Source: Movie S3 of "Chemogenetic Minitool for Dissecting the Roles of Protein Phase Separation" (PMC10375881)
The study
The authors build a pair of small protein tags, CEL and ZIF, designed to bind each other when the drug lenalidomide is added, and test it in living cultured human cells. In one test, CEL is fused to the catalytic part of SOS (SOScat, an activator of Ras and the ERK pathway) and ZIF is fused to a plasma-membrane anchor (CAAX).

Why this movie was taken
It belongs to a set using the ERK activity reporter ERK-SPARK. Here DMSO, the vehicle, is given instead of lenalidomide. The cells are most likely HEK293 expressing both tagged constructs (inferred from the main text). Green is taken to be ERK-SPARK, a GFP-based reporter designed to gather into bright droplets when ERK is active. Only the green channel is shown, in one panel. The printed clock runs from 0 to 69 min, about 1 min per frame. No scale bar is visible in the frames seen.

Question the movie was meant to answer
Does the distribution of the green ERK reporter change over time in cells given DMSO, and if so, when and where?

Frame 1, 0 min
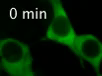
These cells carry a Ras-ERK switch with its trigger left out. SOScat loads Ras with GTP, but Ras sits on the inner face of the plasma membrane, so SOScat free in the cytosol meets it only inefficiently. Lenalidomide would glue CEL-SOScat to the ZIF-CAAX membrane anchor, concentrating the activator beside Ras and driving Raf, MEK and then ERK. With DMSO there is no glue, so the experiment asks whether the two constructs leak, or whether serum, vehicle or imaging activates ERK by itself.

ERK-SPARK reports the outcome: in the published design, ERK phosphorylates a substrate peptide, a phospho-binding domain grips it, and multivalent tags crosslink the GFP into droplets, which phosphatases can reverse.

At the start the reporter is dispersed. In the three main cells it fills the cytoplasm smoothly, with no distinct droplets, so ERK activity is probably below the level needed for condensation, although very small clusters could be missed at this resolution. The nuclei largely exclude it, probably because the multimerised reporter is too big to pass nuclear pores freely, so it mainly samples cytoplasmic ERK. The upper cell's cytoplasm is brighter than its neighbours', most likely from higher expression or greater thickness rather than stronger signalling, since droplets, not total brightness, report activity.

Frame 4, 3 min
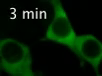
ERK-SPARK stays dispersed through the first three minutes, so nothing suggests that ERK has crossed the level needed to condense the reporter. All three cells keep a smooth cytoplasm and a dark nucleus, with no droplets. This is still weak evidence against leak: a signal has to pass from Ras through Raf and MEK to ERK, and then enough phosphorylated reporter must build up to crosslink. In a companion movie of this set, presumably the lenalidomide case, the first droplets show only at about 3 min.

The cytoplasm dims by roughly 10 to 20% in all three cells together. Because no puncta gain what the diffuse pool loses, this is more likely bleaching or a focus shift than reporter moving into droplets.

The clearest change is at the cell edge. A thin process beneath the right-hand cell shortens by 1 min and is a faint, rounded nub by 2 to 3 min, probably ordinary actin-driven retraction, or the process leaving the focal plane. The nub is dim and lies outside the cell body, so it should not be counted as an ERK droplet.

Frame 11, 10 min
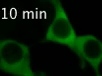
ERK-SPARK remains dispersed through 10 min, so ERK activity probably stays below the level that condenses it. All three cells keep a smooth cytoplasm and dark nucleus, and no lasting puncta appear. This is stronger evidence than at 3 min, because in the companion movie that is presumably the lenalidomide case droplets are plentiful from 4 min on. Any leak through unanchored SOScat is therefore probably weak or balanced by Ras-GTP hydrolysis and phosphatases, though low, steady ERK activity could go unseen. The cytoplasm keeps dimming to 6 min, brightens again in all three cells by 8 min, then dims; such a shared recovery without puncta points to focus or illumination, and bleaching alone cannot explain it.

The cells themselves keep making small adjustments. The fine process beside the upper cell dims and thins near its base, while the lower-left cell narrows slightly below its nucleus, probably through ordinary adhesion and actin remodelling. The nuclei move by different amounts while the upper cell's base stays put, so drift alone does not explain their shift. The nub beneath the right-hand cell persists and looks slightly longer by 9 to 10 min, and a faint patch beside the lower-left cell's base becomes clearer from 7 to 8 min, perhaps a protrusion or a neighbour's edge.

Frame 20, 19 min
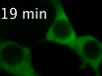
ERK-SPARK stays dispersed through 19 min, and no cell gains lasting cytoplasmic droplets. A signal leaking from unanchored SOScat has now had ample time to reach ERK, so the two constructs, without lenalidomide to join them, probably keep ERK output below the condensation level. Steady activity beneath that level remains possible. A second shared brightening peaks near 16 min and fades, again without puncta.

What changes is cell shape and nuclear position. The upper cell's nucleus settles toward its broad base while the cell outline barely moves, so drift alone does not explain the nuclear shift; the cytoskeleton probably repositions it, though a focus change could contribute. The lower-left cell's nucleus also shifts, its shoulder narrows into a corner, and the cytoplasm above the nucleus thins and dims, with no puncta to account for the loss.

The nub beneath the right-hand cell broadens into a lumpy protrusion by 16 to 19 min, which suggests local membrane and actin remodelling. The upper cell's fine process lengthens: it keeps dimming near its base, but from about 12 min a very faint thread appears farther out, toward the lower-left cell. The thread lies along the margin of a fourth, barely labelled cell that fills the space between those two, so it may follow that neighbour's edge.

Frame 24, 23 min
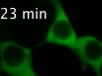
ERK-SPARK remains dispersed through 23 min, with smooth cytoplasm and dark nuclei in all three cells, so ERK output still probably sits below the condensation level. The cytoplasm brightens in all three cells by 23 min, but no puncta form. This is the third such rise, after those near 8 and 16 min, and it returns the cells close to their 8 min brightness. A regular, shared rhythm of about 8 min that keeps recovering fits focus or illumination, not ERK signalling, and leaves little room for steady bleaching since 8 min.

The lumpy protrusion beneath the right-hand cell loses its broad outline from 20 min and is a small, faint remnant by 23 min. Its growth was therefore temporary, probably a local cycle of membrane extension and actin-driven retraction, although it could also have left the focal plane. The thread between the upper and lower-left cells becomes clearer along its middle by 22 to 23 min, more than the shared brightening would explain. The lower-left and right-hand nuclei shift slightly, continuing the modest repositioning without any accompanying reporter redistribution.

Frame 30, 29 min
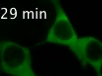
ERK-SPARK stays dispersed through 29 min, with no lasting droplets in any of the three cells, so ERK output probably remains too low to condense it. All three cells dim steadily after 23 min, the falling phase of the shared 8 min rhythm. No puncta take up the lost signal, so focus or illumination explains this better than signalling.

The cells continue to reshape. The right-hand cell's cytoplasm fills out on the side facing the upper cell, and its margin comes to meet the small remnant beneath it. By 28 to 29 min the remnant looks like a short, ragged projection of the cell edge, so the protrusion had not fully retracted. The lower-left cell's squared shoulder slopes inward. The thread from the upper cell strengthens even as the cells dim, and appears to reach this shoulder as a nearly straight, beaded line, still along the margin of the barely labelled neighbour. It could be a thin membrane link under slight tension or a sheet squeezed along that neighbour's edge. The upper cell's nucleus becomes slightly less round and narrows toward the cell's apex by 29 min, probably through cytoskeletal forces or a small change in focal plane.

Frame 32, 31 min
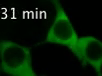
ERK-SPARK remains dispersed through 31 min, so ERK output still probably lies below the condensation level. A tiny speck under the lower-left nucleus at 30 min is gone a minute later, and a faint patch at that cell's shoulder, present since the start, stays weak and poorly defined. Neither behaves like a growing droplet, although very small, brief clusters cannot be ruled out.

The cytoplasm brightens in all three cells, on schedule for the shared rhythm that also peaked near 8, 16 and 23 min. Such regular rises and falls, without puncta, fit focus or illumination better than ERK switching on and off. The seam where the upper and right-hand cells abut is a little sharper, though it was already visible before; sharper focus and slight reshaping of the contact could both contribute. The thread and the ragged projection persist with little change, so the cells' edges are fairly quiet over these two minutes.

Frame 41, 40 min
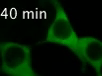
ERK-SPARK stays dispersed through 40 min: none of the three cells gains a lasting droplet, and their nuclei stay dark. Slow build-up of phosphorylated reporter now looks less likely as the reason for the missing droplets. More probably, SOScat without its membrane link gives ERK output that phosphatases keep below the condensation level, though steady weak activity would still be missed. The shared dimming to 36 min and rise to 39 min repeat the rhythm of about 8 min.

The cell edges become active again. The ragged projection beneath the right-hand cell draws out into a slender process by 36 min and keeps its length to 38 min, then looks fainter at 40 min. The margin beside it smooths, so local actin-driven extension is probable, although part of the process may simply have come into focus. The lower-left cell's raised upper margin sinks and flattens by 36 min, leaving its shoulder squarer again. The thread now bows along the barely labelled neighbour and fades toward that shoulder, so whether it still connects the two cells is unclear. From 37 to 39 min a weak, smooth signal also appears beside the outer end of the upper cell's long apical process, perhaps the process spreading or another cell moving in.

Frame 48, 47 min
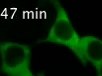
ERK-SPARK stays dispersed through 47 min, with no discrete droplets in any of the three cells. SOScat without its membrane link still does not drive enough ERK output to condense the reporter. The upper cell brightens near the right-hand cell by 47 min, but the signal is broad and smooth, and the right-hand and lower-left cells brighten by at least as much over the same two minutes. This is the next peak of the shared 8 min rhythm, so it reflects focus or illumination, and gives no sign of local ERK activation. The upper cell's nucleus has moved slightly toward the contact, probably by cytoskeletal pull.

The right-hand cell takes up its slender process again: it persists to 42 min, is shorter from 44 min, and by 46 to 47 min is a stubby, ragged corner as the adjoining cytoplasm fills out around its base. The earlier extension was therefore temporary, probably ordinary actin-driven edge cycling. A faint patch returns beside the lower-left cell's base at 46 to 47 min, where one was also visible during the first 20 min. It may be a protrusion or a neighbour's edge passing through focus; it lies outside the cell body, so it does not count as an ERK droplet.

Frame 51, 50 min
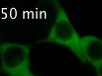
ERK-SPARK stays dispersed through 50 min, and the brightening at 47 min has left no site of condensation. All three cells dim together from 48 min and no puncta remain. Droplets driven by local ERK activity would be expected to sharpen and stand out from a depleted background, so this supports a passing change of focus or illumination. The seam where the upper and right-hand cells abut stays visible at their upper notch, so the two cells remain distinct.

The faint patch beside the lower-left cell's base shrinks by 49 min and is gone at 50 min, as a brief protrusion or something passing through the focal plane would be. The right-hand cell's ragged corner becomes slightly blunter, while the upper cell's thread remains faintly visible toward the lower-left cell. The weak signal beside the upper cell's apical process persists even as the cells dim. Cell edges therefore continue their small adjustments without any matching change in the ERK readout.

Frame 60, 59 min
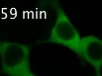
ERK-SPARK stays dispersed through 59 min, with no lasting droplets in the three cells, so SOScat without its membrane link still does not appear to raise ERK output to the condensation level. The cells brighten together to a peak near 55 min and dim again, on the same 8 min rhythm.

The main event is withdrawal of the ragged corner beneath the upper and right-hand cells. It dims and blunts by 53 min and the margin is smooth by 54 to 55 min, probably by actomyosin-driven retraction. I had assigned this corner to the right-hand cell, but the upper cell may contribute to it. A faint spot appears just outside the smooth margin from 56 to 57 min, after a short gap, so it could be a fragment or fibre left behind, a new process, or something coming into focus.

Over the same minutes the upper cell draws in its opposite base corner, its thread dims near that corner but persists farther out, and its nucleus shifts toward the right-hand cell. The reporter gains nothing at that contact relative to the right-hand cell, so there is no sign of local ERK activation. Beside the upper cell's apical process the smooth side signal grows clearly while the process itself dims, probably as the process bends and spreads or another cell moves in.

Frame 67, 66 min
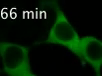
ERK-SPARK stays dispersed through 66 min in all three cells, so more than an hour in vehicle has not carried ERK output to the condensation level. The cytoplasm near the contact between the upper and right-hand cells is smooth and follows the shared brightness rhythm, apart from a tiny speck visible only at 64 min, too brief to count as a droplet. The notch and seam between the two cells remain distinct.

The upper cell partly reverses its recent contraction: its base corner spreads back toward the lower-left cell and its nucleus shifts slightly the same way, probably through renewed edge extension and cytoskeletal pull. The thread from that corner persists and strengthens toward the lower-left cell from about 62 min. The smooth signal beside the upper cell's apical process also persists, now curving along the upper border of the barely labelled neighbour.

The spot beneath the right-hand cell lengthens into a dim streak from 60 to 64 min, then gathers into a more compact, brighter spot at 65 to 66 min. It may be a thin process extending and pulling back, a retraction fibre gathering up, or a shed membrane fragment; because it lies outside the cell body, it does not count as a cytoplasmic ERK droplet.

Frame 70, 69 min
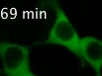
ERK-SPARK ends the movie as it began, dispersed through the cytoplasm and low in the nuclei, with no lasting droplets in any of the three cells. Over 69 min in DMSO, SOScat without its membrane link therefore appears not to push ERK past the condensation level. This movie alone cannot show that these cells' reporter can respond; a companion movie of the set, presumably the lenalidomide case, does show droplets from about 3 min in other cells, so the reporter and the imaging can reveal them. Weak, steady ERK activity also remains possible.

The cytoplasm stays dim to 68 min and brightens smoothly in all three cells at 69 min, one more turn of the shared 8 min rhythm and so not a sign of signalling. The seam between the upper and right-hand cells stays distinct, and the upper cell's nucleus keeps much the same size. The compact spot beneath the right-hand cell dims at 67 min and is a group of faint specks by 69 min, partly recovering as the whole field brightens. It does not grow as a condensate would, and a fragment, fibre or thin process all remain possible.

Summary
These cells carry a Ras-ERK switch without its trigger. Lenalidomide should join CEL-SOScat to the ZIF-CAAX membrane anchor, placing the activator beside Ras and driving Raf, MEK and ERK. ERK-SPARK should then condense into droplets. With DMSO, SOScat presumably stays mostly off the membrane, so any Ras activation is probably weak enough for GTP hydrolysis and phosphatases to contain.

From 0 to 69 min, ERK-SPARK stays smooth in the cytoplasm and low in the nuclei of all three main cells, with no lasting droplets. After an initial dimming, cytoplasmic brightness rises and falls about every 8 min in all three cells, peaking near 8, 16, 23, 31, 39, 47, 55 and 63 min and rising again at 69 min. Another droplet-free movie of the set brightens at nearly the same minutes, so this is most likely focus or illumination and not signalling.

The cells still move. The edge beneath the right-hand cell forms a lumpy protrusion by 19 min, a slender process by 36 min and a ragged corner by 47 min, then is smooth by 55 min. Nuclei shift modestly. A faint thread lengthens from the upper cell toward the lower-left cell between about 12 and 30 min, and from about 38 min a smooth signal spreads beside the upper cell's apical process. Actin and other cytoskeletal forces probably drive these changes.

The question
No ERK-related redistribution is visible at any time or place in the three main cells. The frames at 0, 19, 31, 50 and 69 min all show diffuse cytoplasmic reporter and dark nuclei. The upper cell's brightness near the right-hand cell at 47 min is part of the shared rise in all three cells. Specks inside cells at 30 and 64 min last one frame each, and the specks outside the right-hand cell at 69 min are not cytoplasmic droplets.

The movie answers the distribution question clearly at this resolution, for a few cells. A companion movie, presumably with lenalidomide, shows obvious droplets from 3 to 4 min at the same image scale, so droplets of that kind would have been seen here. Whether ERK was inactive is only partly answered: weak activity or tiny clusters could be missed, and these particular cells are not shown to be able to respond.

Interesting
First, the lower edge of the right-hand cell repeatedly extends and withdraws. A faint spot appears outside it from 56 to 57 min, shortly after the margin clears, lengthens into a streak by 60 to 64 min and is faint specks by 69 min. This may be actin-driven edge cycling, with a retraction fibre, new process or shed membrane. Confidence is moderate for cycling and low for shedding, since focus varies. Membrane and F-actin markers in z-stacks, with Arp2/3 or myosin inhibition, would test it.

Second, the thread from the upper cell appears to reach the lower-left cell near 29 to 31 min and persists to the end, along the margin of a fourth, barely labelled cell. It could be a thin sheet following that neighbour, a retraction fibre or a tunnelling nanotube; its gradual lengthening argues against a leftover division bridge. Confidence that it connects the two cells is low. Membrane, actin and tubulin labels, plus photoactivated GFP to test transfer, would distinguish these.

Third, the nuclei exclude most of the reporter throughout, so it may miss nuclear ERK activity. Confidence is high for the low nuclear signal and moderate for the blind spot. A nuclear-targeted ERK biosensor or a kinase translocation reporter, with phospho-ERK staining and EGF or MEK-inhibitor controls, would test this and reveal weak activity.

